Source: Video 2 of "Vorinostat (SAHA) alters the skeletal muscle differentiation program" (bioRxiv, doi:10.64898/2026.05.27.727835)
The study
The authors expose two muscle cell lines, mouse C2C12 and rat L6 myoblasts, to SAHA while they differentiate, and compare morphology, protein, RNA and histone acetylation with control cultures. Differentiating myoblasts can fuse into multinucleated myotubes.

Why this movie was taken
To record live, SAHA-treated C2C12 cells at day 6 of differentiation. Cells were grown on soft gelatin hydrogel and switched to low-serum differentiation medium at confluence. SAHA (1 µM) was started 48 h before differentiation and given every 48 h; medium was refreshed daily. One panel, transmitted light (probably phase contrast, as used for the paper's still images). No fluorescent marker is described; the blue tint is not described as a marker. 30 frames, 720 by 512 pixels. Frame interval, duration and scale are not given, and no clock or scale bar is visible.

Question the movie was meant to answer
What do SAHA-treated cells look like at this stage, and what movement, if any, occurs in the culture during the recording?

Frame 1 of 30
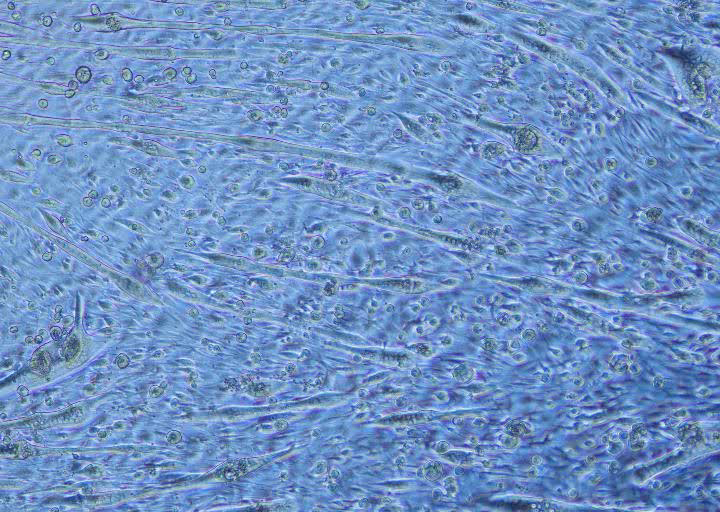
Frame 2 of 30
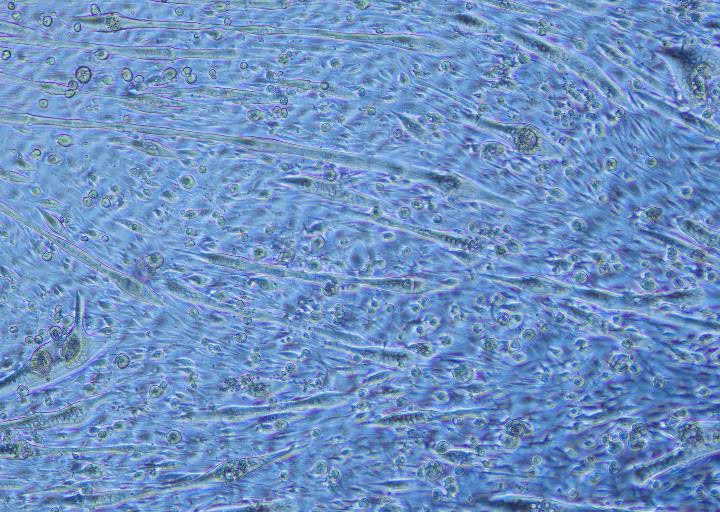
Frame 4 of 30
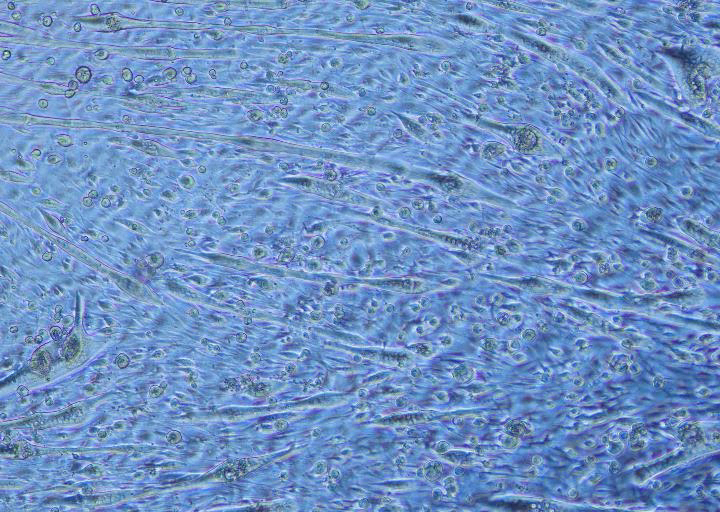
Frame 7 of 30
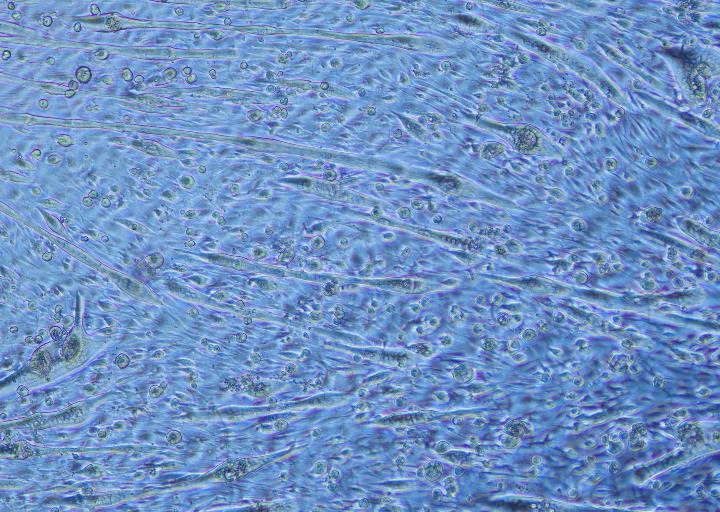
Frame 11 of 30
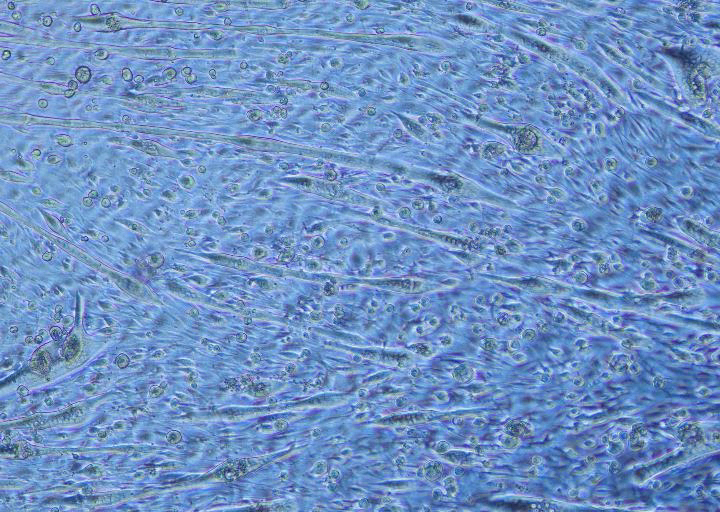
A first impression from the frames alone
Both active tubes shorten in one local stretch, while their dense, thick segments are towed passively. Seen: in the long tube the dark tip and the opposite side converge on the middle by up to about 3%, and the pale taper beyond the tip shifts less, so the end is stretched. In the banded tube the swelling slides toward a thinner contracting stretch and back. The same division in two tubes suggests that force comes from a restricted part of each tube. Inference: sarcomeres may be better assembled there, calcium release may be local, or all parts may activate while weaker, nucleus-rich segments are overstretched. SAHA might make maturation along a tube more uneven, but this movie cannot show that.

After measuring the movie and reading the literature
Only part of two muscle tubes contracts
In the two muscle tubes that twitch in this SAHA-treated culture, one short fixed stretch shortens by roughly 4-7% while neighbouring parts of the same tube are pulled longer and the dense, thick parts are dragged along almost unchanged.

What is missing comes first: there is no twitching control, no sarcomere, calcium or membrane image, and the only structural test possible, a search for banding, was negative. The cause is therefore open, and no SAHA effect can be claimed.

What is seen is clear. Of 12 tubes traced in this field, 2 twitch, and in both only one stretch shortens. In the long tube with the dark tip, texture left of centre moves right by up to 2.6 px and texture right of centre moves left by about 2.2 px, around a node that stays at x 321-325 in 8 of 8 contracted frames. The stretch between x 258 and 375 shortens by 4.0 +/- 0.4%. Left flank, right flank and the taper beyond the tip all lengthen in 8 of 8. The dark tip hardly changes length (+0.17 +/- 0.2%). A second tube repeats this on its own schedule (r = -0.12): x 238-285 shortens by 5.5%, both flanks lengthen in 5 of 5, and its banded swelling moves half a pixel with no change of length. Flank lengthening follows active shortening over all 30 frames (r = -0.92 to -0.97). A split of relaxed frames, an injected uniform strain and three analysis windows argue against artefact. Three points weigh against the wording: the size depends on the window, the tip lengthens slightly in some frames, and the banded tube nearest the tip mostly drifts. If that tube was meant, half the claim fails.

That force comes from a restricted part is inferred. In a simple elastic model a uniformly activated tube never lengthened anywhere in 400 random cases, while local tension reproduced the pattern. I put non-uniform tension at about 80%. Silent segments, weaker active segments and local calcium release all remain possible. So does the plain alternative that each apparent tube is more than one cell, since dark patches or a faint edge lie at the borders of the active stretches.

The control movie shows whole-field jolts and no twitch; an injected twitch of 0.36 px peak was recovered, one of 0.12 px was near noise. The paper says only that contraction was still observed, and Figs 1-3 and both supplements do not address it. Heterogeneous contraction along cultured myotubes is already noted, and damaged sarcomeres are known to stretch beside shortening ones. What remains new is the measured layout in two tubes. Recording calcium, then staining the same tubes for alpha-actinin, membrane and nuclei, would separate the causes.

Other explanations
1. Uneven adhesion or stiffness with uniform activation. Against: no lengthening in 400 of 400 model runs. For: real gel and layered cells are not 1-D. About 7%.
2. Whole tube activates, weaker segments overstretched. Indistinguishable here from silent segments; a form of the best explanation.
3. Local calcium release. For: local rises occur in C2C12 after uncaging or with cadmium. Against: light-evoked depolarisation filled the stimulated cells in under 25 ms. Untested here; about 20% as cause.
4. Several overlapping or end-to-end cells, one of them active. For: dark patches near x 240 and 395 in A and a faint edge near x 285 in B sit at the borders of the active zones. Against: outlines look continuous. Untested without a membrane marker; about 25%, and it would make the finding trivial.
5. Compression, drift or tracking artefact. Against: null, injection, three windows, two independent tubes. Under 3%.

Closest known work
Nearest: PMC10427763 (opened at passages). Same: its PIV methods say 'because of the heterogeneity of contraction along the muscle cell' nuclei were used as reference points, and it counts myotubes with partial striations. Differs: light-driven; no segment strains in the passages read. What is left as new: the measured strain layout (one shortening zone, lengthened flanks, towed dense parts) in 2 spontaneously twitching SAHA tubes.
PMC4726327 (opened at passages): sarcomeric lesions lengthen while neighbouring sarcomeres shorten in stimulated C2C12 myotubes. Same principle; differs in scale and cause.
PMC5353687 (opened at passages): trichostatin A raised striation and displacement of single points in C2C12; no strain along tubes.
PMC5593883 (opened at passages): uncaged calcium stays within about 20 um; depolarisation-evoked calcium is global.
PMC12717204 (opened at passages): twitching C2C12 on gelatin hydrogel; no strain analysis in passages read.
PMC4650824 (opened at passages): only a fraction of C2C12 myotubes is striated or contractile.

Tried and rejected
- Striations marking the active zones: suggested by a first spectrum, rejected because background strips, tip and swelling were as strong.
- Tube C as a contractile tube: mainly drift with A; small strain SD (0.43%) beside A's active zone.
- Control comparison: no twitch; slow motion follows a jolt; weak twitches could be missed.
- Uniform tension with random adhesion and stiffness: cannot give lengthened flanks.
- Strictly rigid dark tip: slightly lengthened in 1 of 8 (5 of 16) frames.
- Propagation along the tube: not attempted; frame interval unknown.

